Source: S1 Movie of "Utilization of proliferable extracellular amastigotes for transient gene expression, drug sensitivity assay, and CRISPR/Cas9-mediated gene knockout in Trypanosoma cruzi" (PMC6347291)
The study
The authors work with the amastigote stage of T. cruzi (Tulahuen strain), the round, flagella-less stage that normally replicates inside mammalian host cells. They keep amastigotes in host-free culture and test whether they can be electroporated, drug-selected and used in stage-specific experiments.

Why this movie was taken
It belongs to the plasmid transfection experiment. Host-free amastigotes were electroporated with a plasmid carrying mDsRed (red fluorescent protein) and a blasticidin resistance gene, selected with blasticidin in LIT medium, then put on mouse 3T3 fibroblasts. Parasites left outside the cells were washed away after 2 days. The text places the filmed stage at about 4 days post infection. This is a single grey bright-field view of the parasite-host culture, with no fluorescence; the mDsRed channel is a separate file (S2 Movie). Not every parasite in the culture need carry mDsRed. Objective, frame interval, total duration and scale are not given for the movie, and no clock or scale bar is visible in the frames supplied.

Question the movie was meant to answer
After transfection, drug selection and infection, what do the parasites in the 3T3 culture do, in shape, movement and position?

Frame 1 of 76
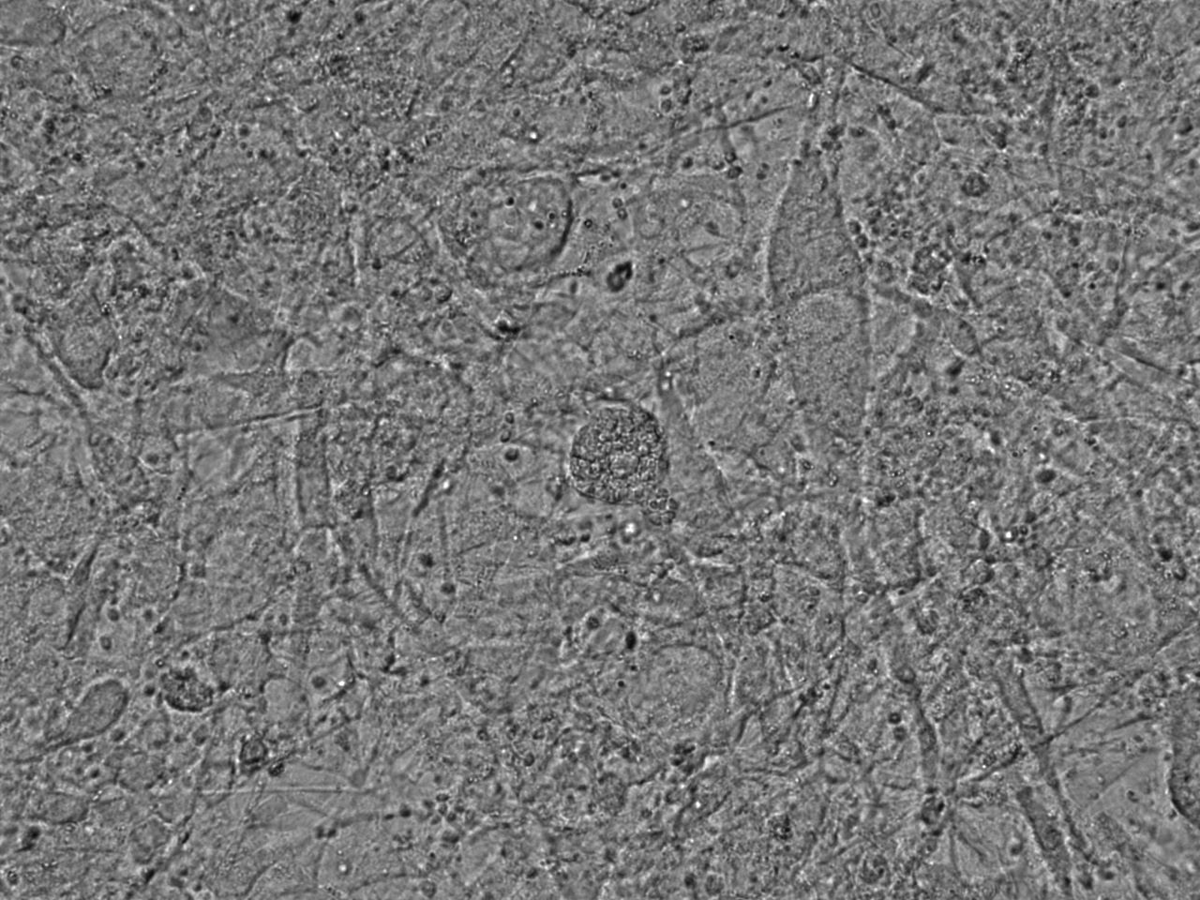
A dense sheet of mouse 3T3 fibroblasts is serving as host for *T. cruzi* that were electroporated as host-free amastigotes and survived blasticidin selection. In other work, invading parasites escape their vacuole and multiply by binary fission as ovoid amastigotes. After about 4 to 7 days, when a cell may hold hundreds, they become flagellated, motile trypomastigotes and the host cell lyses (PMC7112235). The movie tests whether the manipulated parasites still follow this program. Round bodies that stay put would fit amastigotes, whereas bodies that bend, slide and exchange places would indicate differentiation.

The fibroblasts are spread and overlapping, with long spindle-shaped bodies and thin processes, so much of the host layer remains attached. Near the centre, one rounded host cell is packed with small bodies around a clear, ring-like structure, and a lobed bulge of the same kind of bodies is attached to its lower edge. The companion mDsRed recording of this field fills both the cell and the bulge with labelled bodies, so this is a heavily infected fibroblast carrying transfected parasites. The ring-like centre carries little mDsRed and is probably the host nucleus or a large vacuole. The many small dark round bodies scattered through the layer are a poor guide to infection: most carry no mDsRed, so they are probably granules, droplets or debris, although parasites without the marker would look the same. A single frame cannot show motility, so differentiation must be judged from behaviour.

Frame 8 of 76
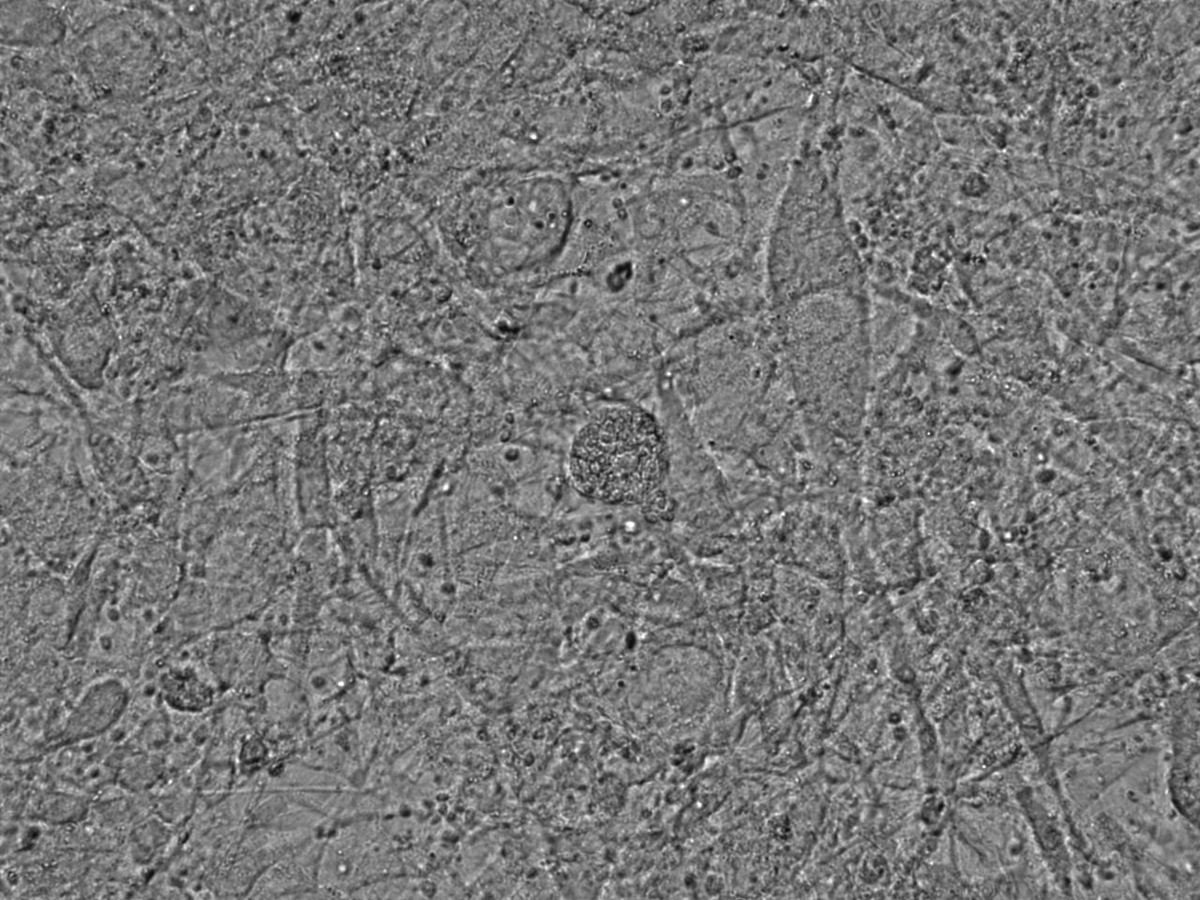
The parasites crowded inside the rounded host cell near the centre are already moving, while the fibroblasts around it hold their shape and position. The small bodies change arrangement at every step within an unchanged outline, and those in the attached bulge reshuffle too, so the bulge is probably an outpocketing of the same infected cell. The ring-like structure among them keeps its place, as a host nucleus or anchored vacuole would. Neighbouring cells stay equally sharp and still, so this is not refocusing or drift. Self-propelled parasites would produce it, although passive jostling could contribute.

To one side, in a clear, rounded part of a host cell at the end of a long spindle-shaped process, a curved dark line shortens into a compact dark body within the first few frames and stays compact. The site carries no mDsRed in the companion recording, so a host vesicle or tubular organelle seen from a changing angle is the safer reading, though an unlabelled parasite is possible. The scattered round bodies stay put. No host cell ruptures or releases parasites.

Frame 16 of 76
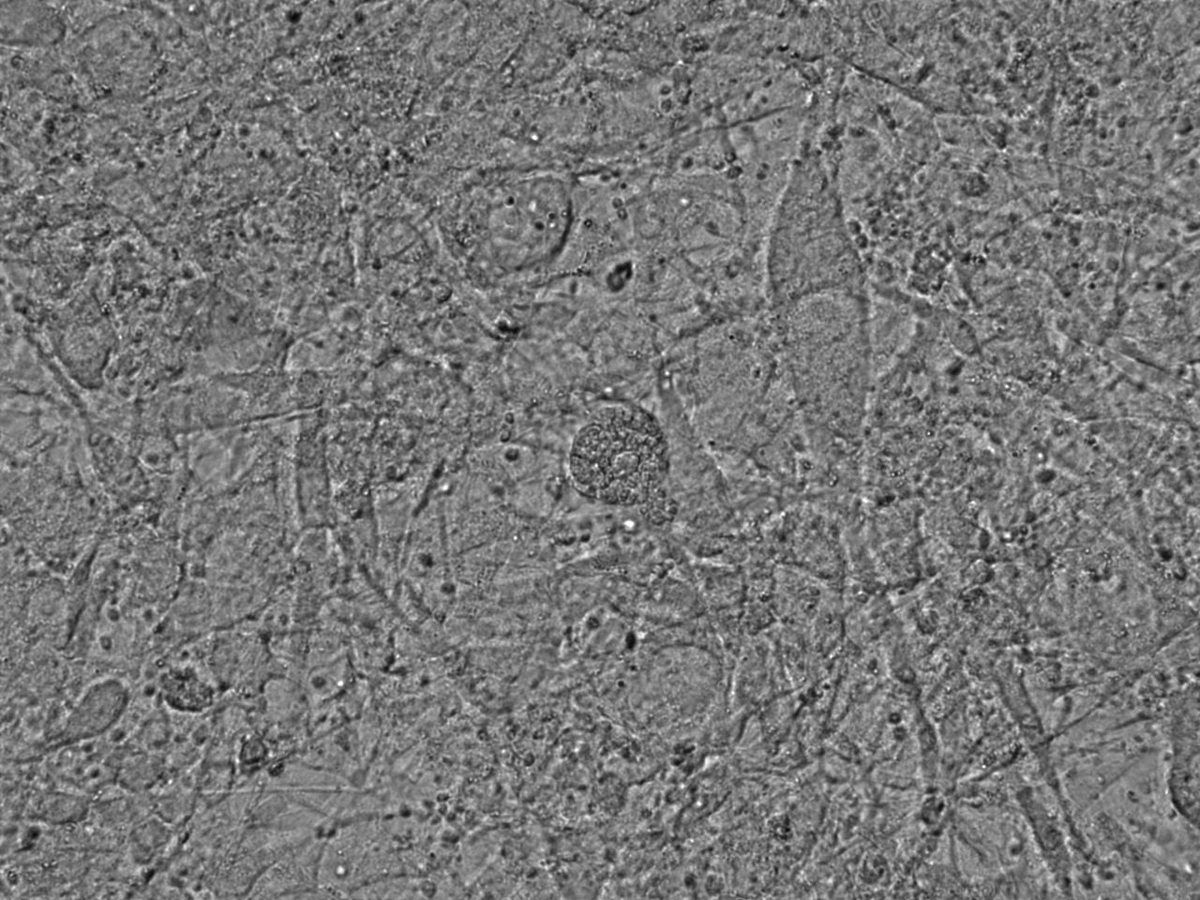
The parasites in the packed cell keep churning inside an intact boundary. They take up new arrangements at nearly every step with no net direction, the attached bulge churns with them, and nothing spills out. Amastigotes are not inert, since their short flagellum beats about 0.7 times a second inside host cells (PMC10128032), but they are regarded as non-motile. Stirring of a whole crowded cell therefore fits parasites that are lengthening their flagellum better, though no flagellum is resolved here and thermal jostling may add to it.

To one side, the compact dark body in the clear host cell draws out into a club shape, with a thick end and a thin tail reaching the cell edge. It flexes but does not leave. Beside it, a dark, triangular veil of thin host cytoplasm begins to withdraw from a smooth area, probably a retracting lamella. The fibroblasts otherwise barely shift. Because 3T3 cells normally crawl visibly within tens of minutes, the recording is probably short, perhaps seconds to minutes. That is too brief to expect division, so the stillness of other bodies does not show that replication has stopped.

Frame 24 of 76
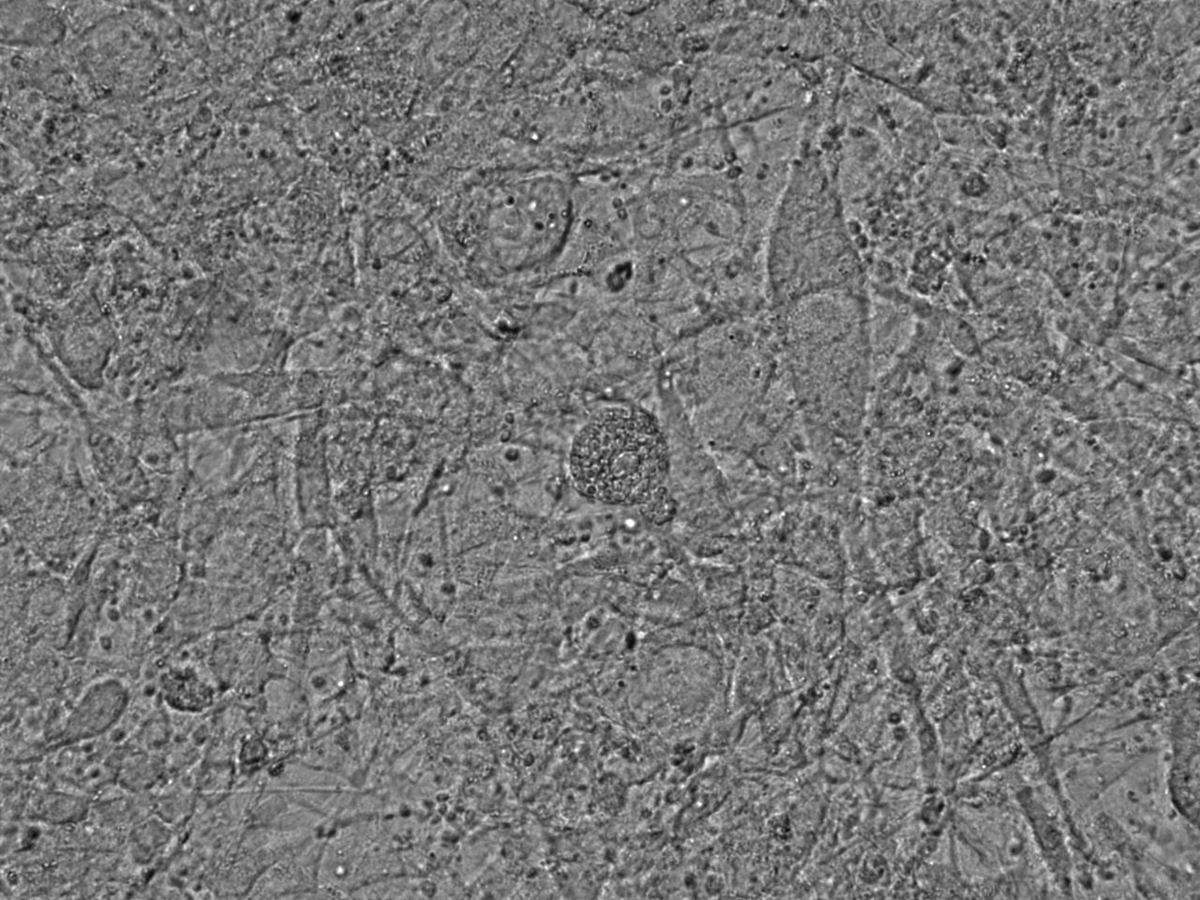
The infected cell near the centre still holds its moving parasites inside a stable boundary. Its interior looks like closely packed, rounded profiles that rearrange without streaming or escaping. Rounded profiles do not rule out elongated parasites, because slender bodies coiled together or seen end-on also look round, so shape here cannot decide the stage. The ring-like body stays where it was while its neighbours jostle, as a host nucleus or large vacuole would. The bulge at the lower edge keeps its own bodies in motion and stays attached, so there is no sign of rupture.

In the fibroblasts to one side, the dark triangular veil withdraws further and leaves smooth, clear cytoplasm behind it. This gradual change in one direction fits a thin lamella retracting and contrasts with the quick, directionless motion in the infected cell. The dark body in the clear host cell switches between club-shaped and compact without leaving its place. The rounded bodies clustered beside the long central fibroblast keep their arrangement. Most carry no mDsRed in the companion recording, so they are probably granules rather than transfected amastigotes.

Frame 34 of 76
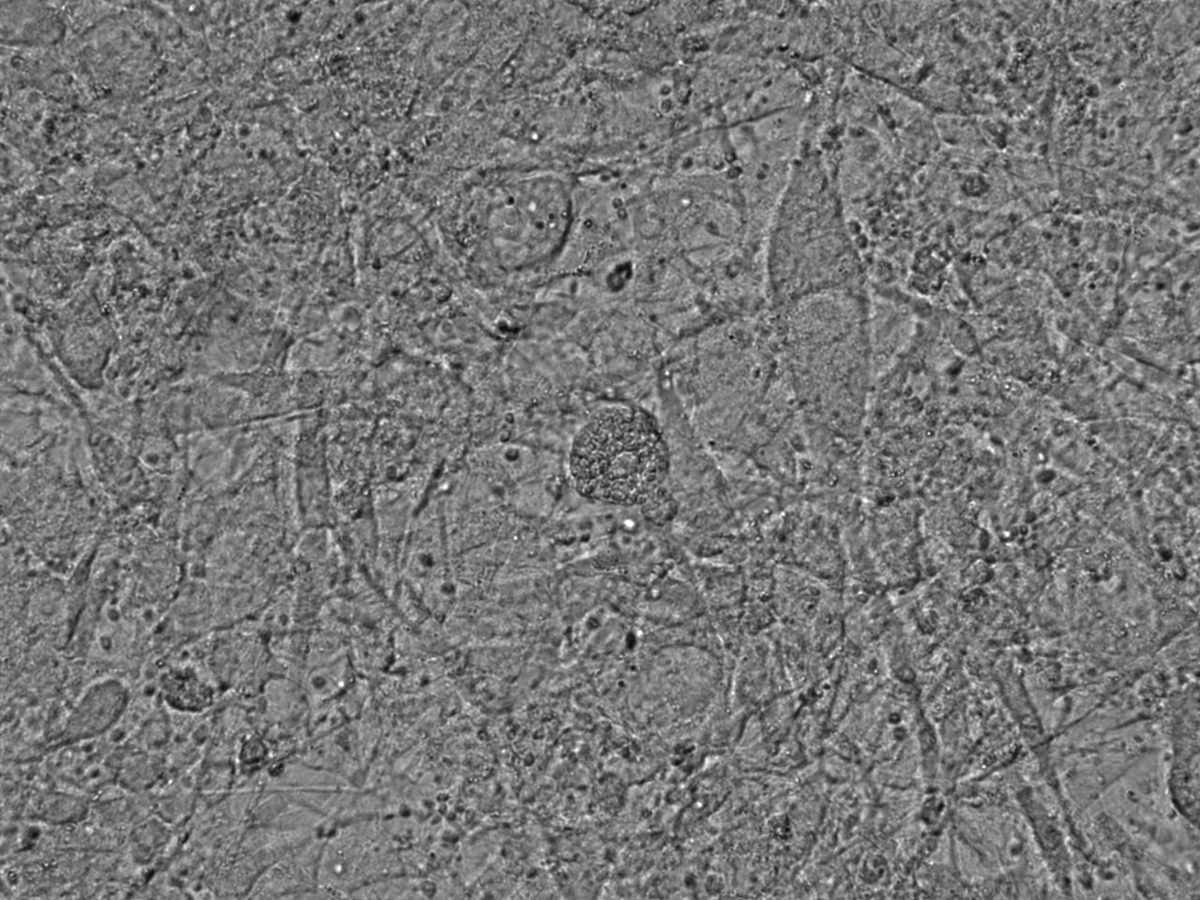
The infection stays in much the same state: parasites keep rearranging inside the packed cell and its bulge, with no visible division, host-cell rupture or escape. The ring-like body persists at the same place among them. Something that stays put while its neighbours move is probably a large vacuole or the host nucleus, and it carries little mDsRed in the companion recording, so it should not count as an amastigote.

In the fibroblasts to one side, the dark triangular veil has largely withdrawn from the smooth area. Dark streaks now radiate from its narrow end, as folds would in a thin lamella that is retracting and gathering. They change slowly and stay anchored, unlike the parasites in the packed cell, and no labelled body moves there in the companion recording. The dark body in the clear host cell lies club-shaped against the cell edge, still flexing near the same spot. None of this amounts to a parasite swimming through the layer.

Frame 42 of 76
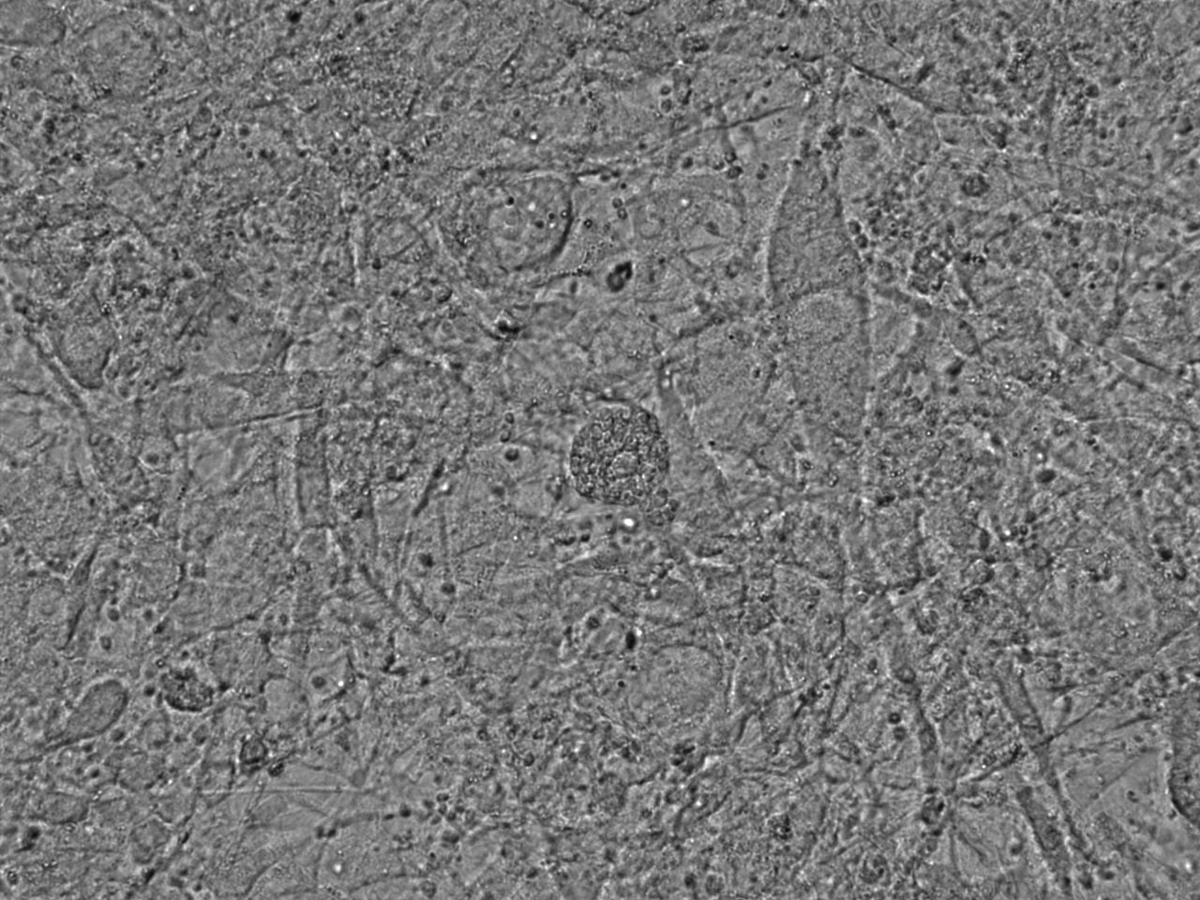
The host fibroblasts are remodelling thin cytoplasm, while the infection itself shows no visible step forward. At the end of the withdrawn veil, a short diagonal streak strengthens into a straighter dark line beside the smooth, clear area. It grows gradually and stays anchored, which fits a fold in a gathering lamella better than a parasite driven by its flagellum.

The clearest displacement outside the infected cell is in the clear, rounded host region nearby. The club-shaped dark body there leaves the position it had held, flattens, and slides along the cell edge toward the narrow end. A body that travels and changes shape is either a host vesicle or tubular organelle being transported, or a parasite. With no mDsRed anywhere along that path in the companion recording, it cannot be counted as a transfected parasite.

The packed cell keeps rearranging its parasites inside an intact outline, and its bulge stays attached. The round bodies beside the long central fibroblast keep their arrangement. No division, rupture or release is visible.

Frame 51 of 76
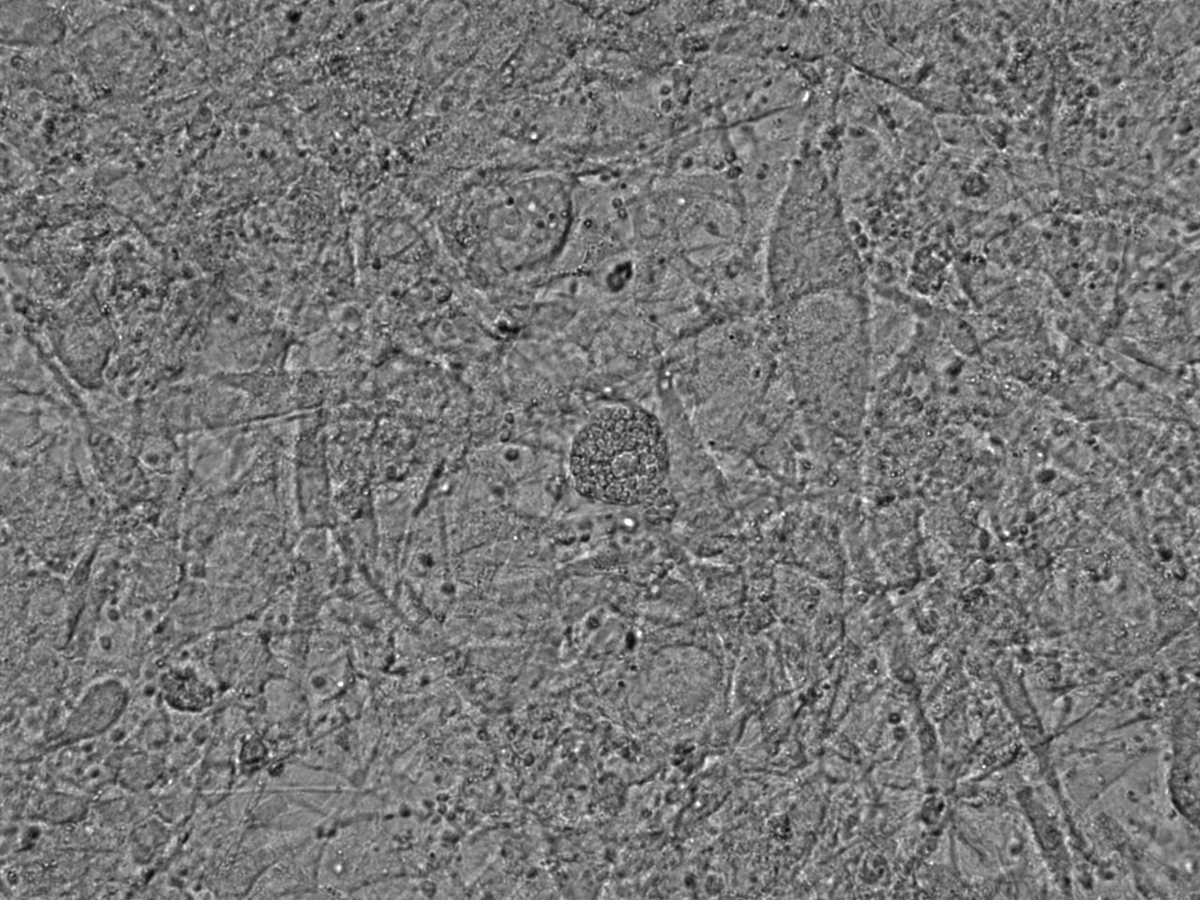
The host cytoplasm around the diagonal streak is still being rearranged. The single dark line breaks into fainter, roughly parallel streaks within the same dark patch, while the cell edges beside it hold. A lamellar fold relaxing, or thin sheets sliding over one another, would do this. Parasites turning in a confined space remain a weaker alternative, because the change is slow and smooth where the labelled parasites in the packed cell shift visibly at each step. Nearby, granules in a large, rounded, finely textured host cell also drift slowly. Most of that cell carries little mDsRed, so organelle movement is more likely than a second crowded infection.

The dark body in the clear host region keeps sliding along the edge and thins to a faint curved line at the narrow corner, either leaving focus or spreading against the membrane.

The packed cell near the centre keeps its size and outline while its parasites go on exchanging places around the stationary ring-like body. Those in the bulge lie for a time as short, parallel, elongated profiles, which is the clearest hint in this view of slender forms. No parasite divides, swims away or leaves a ruptured host cell.

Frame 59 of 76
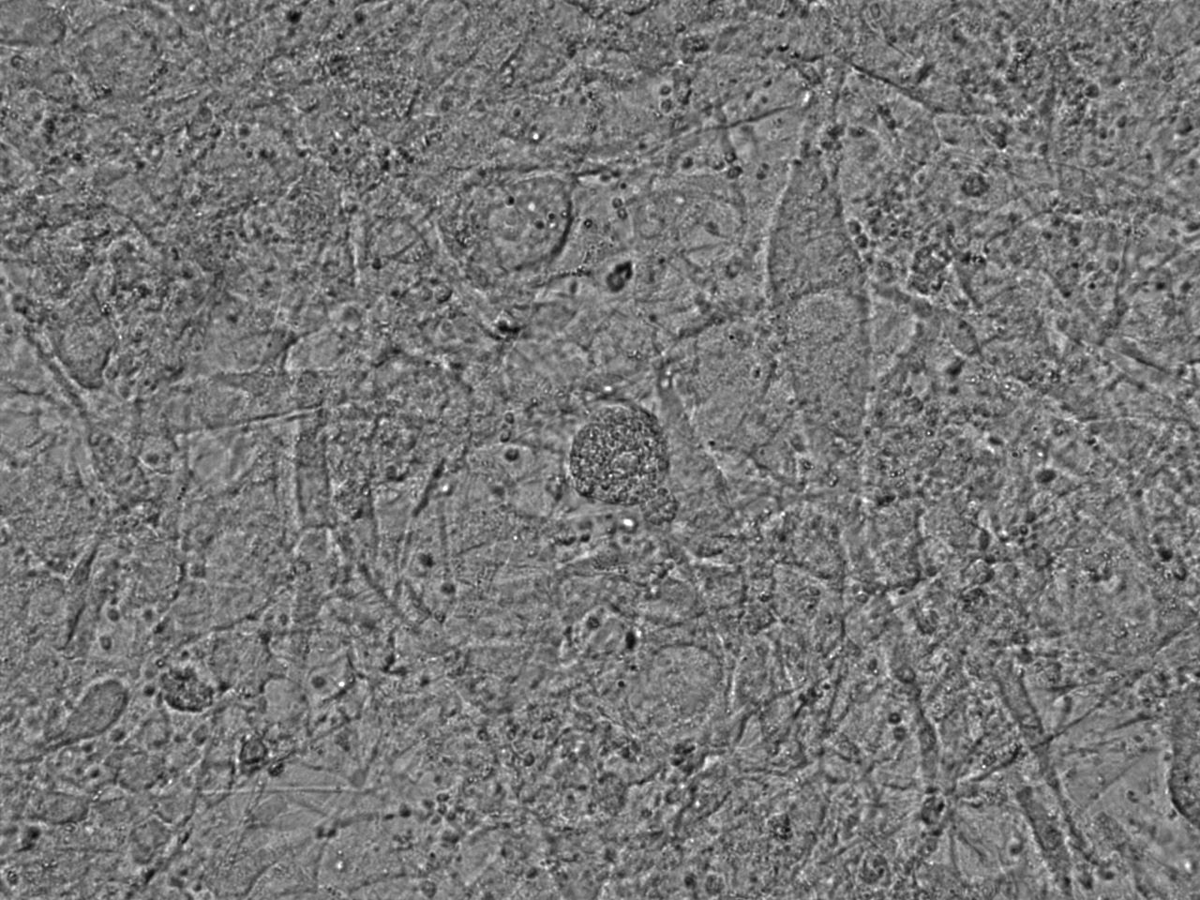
The parasites in the packed cell are still changing places inside an intact boundary. The mix of coarse and fine profiles is much as before, and the ring-like body remains distinct at the same position, which supports a host nucleus or anchored vacuole. The bodies around it exchange places, so this is motion within a crowded, fluid interior rather than a change in the contents. No single flagellum stands out. The bulge at the lower edge is a tight cluster of moving bodies still joined to the cell, so this is not release.

To one side, the parallel streaks shorten and curve as the lamella goes on gathering. At the corner of the adjacent clear host region, the faint curved line left by the sliding dark body gives way to a dark spot at the junction of the two cell edges, and the edge there looks darker and more oblique. The body has probably lodged at the corner or moved under the neighbouring cell. Without mDsRed there, it is not evidence of a transfected parasite on the move. Round bodies elsewhere mostly keep their places.

